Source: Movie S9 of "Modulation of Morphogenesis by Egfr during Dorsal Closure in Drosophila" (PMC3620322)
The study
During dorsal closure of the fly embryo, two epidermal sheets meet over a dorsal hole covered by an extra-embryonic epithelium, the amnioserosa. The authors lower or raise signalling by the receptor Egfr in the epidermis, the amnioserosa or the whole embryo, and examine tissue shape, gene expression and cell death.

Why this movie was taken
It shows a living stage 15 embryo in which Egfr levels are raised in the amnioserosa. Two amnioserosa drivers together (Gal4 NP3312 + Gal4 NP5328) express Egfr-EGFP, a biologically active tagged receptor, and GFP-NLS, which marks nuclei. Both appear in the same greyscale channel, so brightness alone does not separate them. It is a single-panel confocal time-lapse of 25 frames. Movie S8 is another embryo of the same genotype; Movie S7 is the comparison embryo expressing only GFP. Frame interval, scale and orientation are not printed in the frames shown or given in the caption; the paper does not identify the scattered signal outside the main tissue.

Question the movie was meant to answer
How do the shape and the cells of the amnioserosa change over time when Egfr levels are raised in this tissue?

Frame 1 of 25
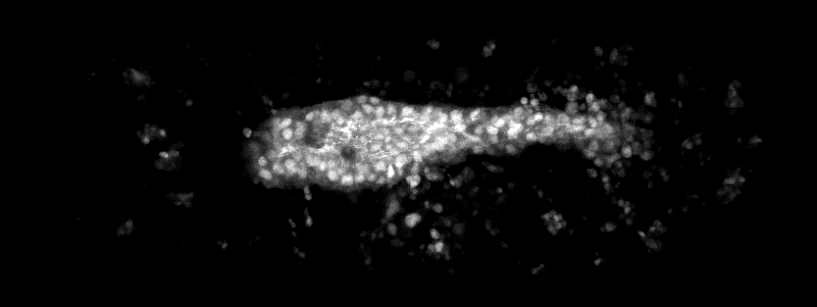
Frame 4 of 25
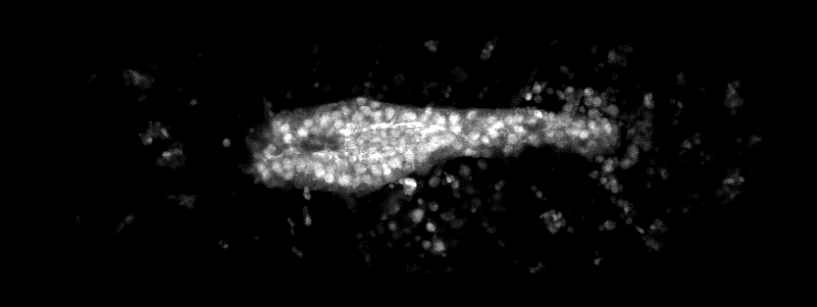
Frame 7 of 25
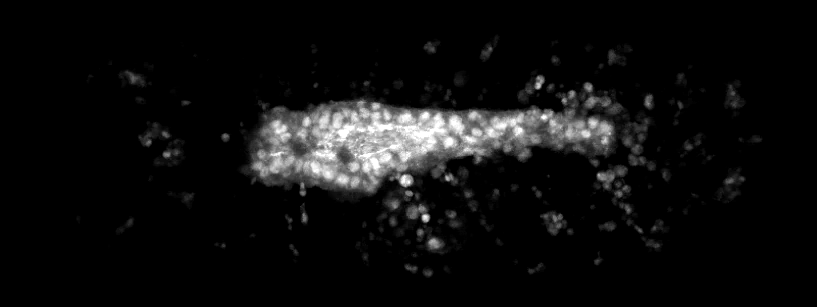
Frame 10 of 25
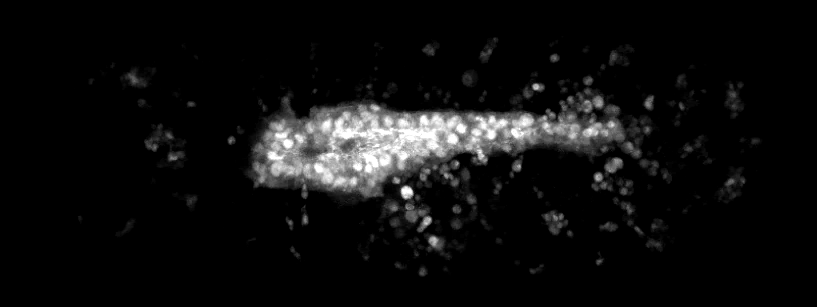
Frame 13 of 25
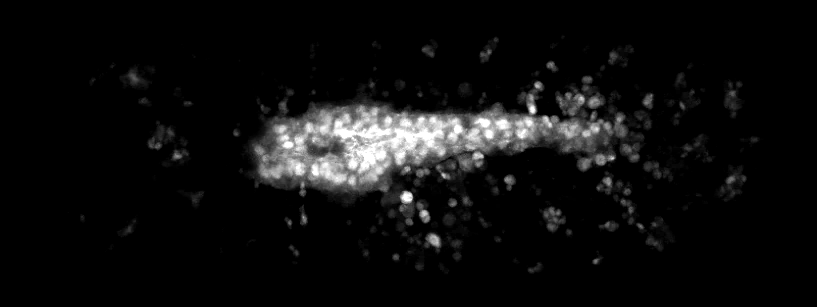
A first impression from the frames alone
The streaks enclose a small-nucleus lens that closes while the labelled outline stays wide. Seen: in frames 1-7 two bright lengthwise streaks bound a lens of small, dim nuclei, with rows of larger nuclei outside. The streaks converge to a wedge by frames 9-10 and to one crumpled midline by about 13-17, yet the outer margin barely narrows. Known: in normal closure, peripheral amnioserosa cells tuck beneath the epidermis, and exposed cells constrict apically. Inference: the lens may be the still-exposed amnioserosa, and the outer rows may already lie under unlabelled epidermis. The hole could then close while an unusually wide internalised tissue persists, so outline width would be a poor measure of closure. The notes read the streaks only as folds. Ordinary buckling of an exposed sheet remains possible.

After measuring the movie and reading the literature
A central lens shuts inside a wide tissue
In one fly embryo with extra Egfr in the tissue covering its back, the rear part of a central lens of small nuclei shrinks between two bright lines more than the surrounding labelled tissue narrows; whether the lens is the remaining opening or a fold was not tested.

First, the missing test. Whether the lens in Movie S9 is the open dorsal hole needs an epidermal leading-edge marker and optical sections; the movie has neither. The structure is seen; its meaning is inferred.

During dorsal closure the epidermis advances over the amnioserosa. The authors report that this tissue fails to narrow anteriorly in S9. In frames 1-7 two bright streaks enclose a lens of small nuclei, flanked by larger ones. Blob size differs in all four frames sampled from 3 to 9: 1.84-1.89 px inside, 2.19-2.39 px outside. The lens nuclei are lower in contrast, not dimmer.

Convergence was measured cleanly in 1 of 4 columns. At x=385 the gap falls from 34 to 13 px by frame 11 (62%), the outline from 85 to 72 px (15%); the gap then reaches 10 px. Raw strips show the wedge. Drift is smaller than this. Two columns failed to track, and at x=400 gap and outline shrink by similar fractions (39% and 26%). Flow moves both outer margins medially. Late widening of the lower flank at x=385 may be a bulge moving along the edge. Anteriorly a dark slit remains to frame 25. Saturation reaches about 21%, obscuring the final midline. So 'the outline stays wide' holds only relative to the lens, and only locally.

What is the lens? Wild-type Movie S6 shows a bright-edged mesh of exposed cells shrinking, with a fainter rim outside that I take to be amnioserosa beneath epidermis. S9 resembles this, favouring exposed lens and covered flanks at about 50%. Folding of an exposed sheet is close behind at about 38%: the upper margin, flank and streak travel together, texture contrast fades in frame 5, and the sister embryo S8 has curved streaks but no clean closing lens, 0 of 1. S7 has no membrane label and cannot serve as a streak control, although its outline narrows normally. No role of Egfr is therefore tested.

The source reports the wide, persistent tissue but, in the text and Fig. 5, not the lens or which part is covered. Internalisation beneath epidermis is known, including with caspases blocked. What remains new is one embryo's shrinking lens within a tissue that failed to narrow, and a caution that outline width may not measure closure.

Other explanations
1. Buckling or infolding of an exposed sheet, streaks as fold crests (about 38%). For: upper margin, flank nuclei and streak move together; S8 shows curved streaks within a broad sheet, frames 36-50. Against: different nuclear size inside and outside; S6 precedent. A mixture, with tucking on one side and folding on the other, is possible.
2. Two populations in one exposed sheet, small medial and larger peripheral cells (about 9%). For: blob sizes differ. Against: the lines meet in a wedge, and peripheral cells are reported to contract first in normal closure.
3. Roll, projection or saturation (about 3%). Saturation limits frames after 13, but convergence at x=385 is present by frame 9 and exceeds drift.

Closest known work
Nearest: PMC3620322 (source, opened): same embryo, failed anterior narrowing and AS persistence. Left as new: only the shrinking lens inside that outline, in one embryo.
PMC12402285 (opened): the AS is internalized beneath epidermis, and blocking caspases still leaves it internalized; suppressing apoptosis slows closure. Closest to closure over surviving AS; different manipulation, no lens-versus-outline comparison in passages read.
PMC9574642 (opened, review): epidermal flanks meet above internalized AS; peripheral AS cells in contact with the leading edge contract first. Normal arrangement.
PMC10775355 (opened): about 10% of AS cells ingress, with more at canthi and beside the epidermis. Wild type.
PMC6945037 (opened): Egfr pathway activation rescues AS death in hnt mutants; earlier stage.
PMC5851697 (opened): Megaselia serosa internalized under closing amnion; other species.
PMC3208594, PMC9553006 (opened): passages found gave no matching case.
Tucking of peripheral AS under epidermis is recalled from older work I did not open.

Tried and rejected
Streak tracking failed at x=360 and 375 (jumps to nuclear rows) and gave near-proportional shrinkage at x=400. Row-mean ridge maxima picked nuclear rows and did not separate S9 from S7. A texture-map script crashed. S6 halo thresholds were unreliable, so S6 is judged by eye. Lens width was not measured in S8 because no clean lens was seen; that is an eye judgement. No repeated frame in S9: frame differences 3.5-5.6. The earlier draft's stronger claim, that closure and narrowing come apart under excess Egfr, was withdrawn: one column, one embryo, no matched control.

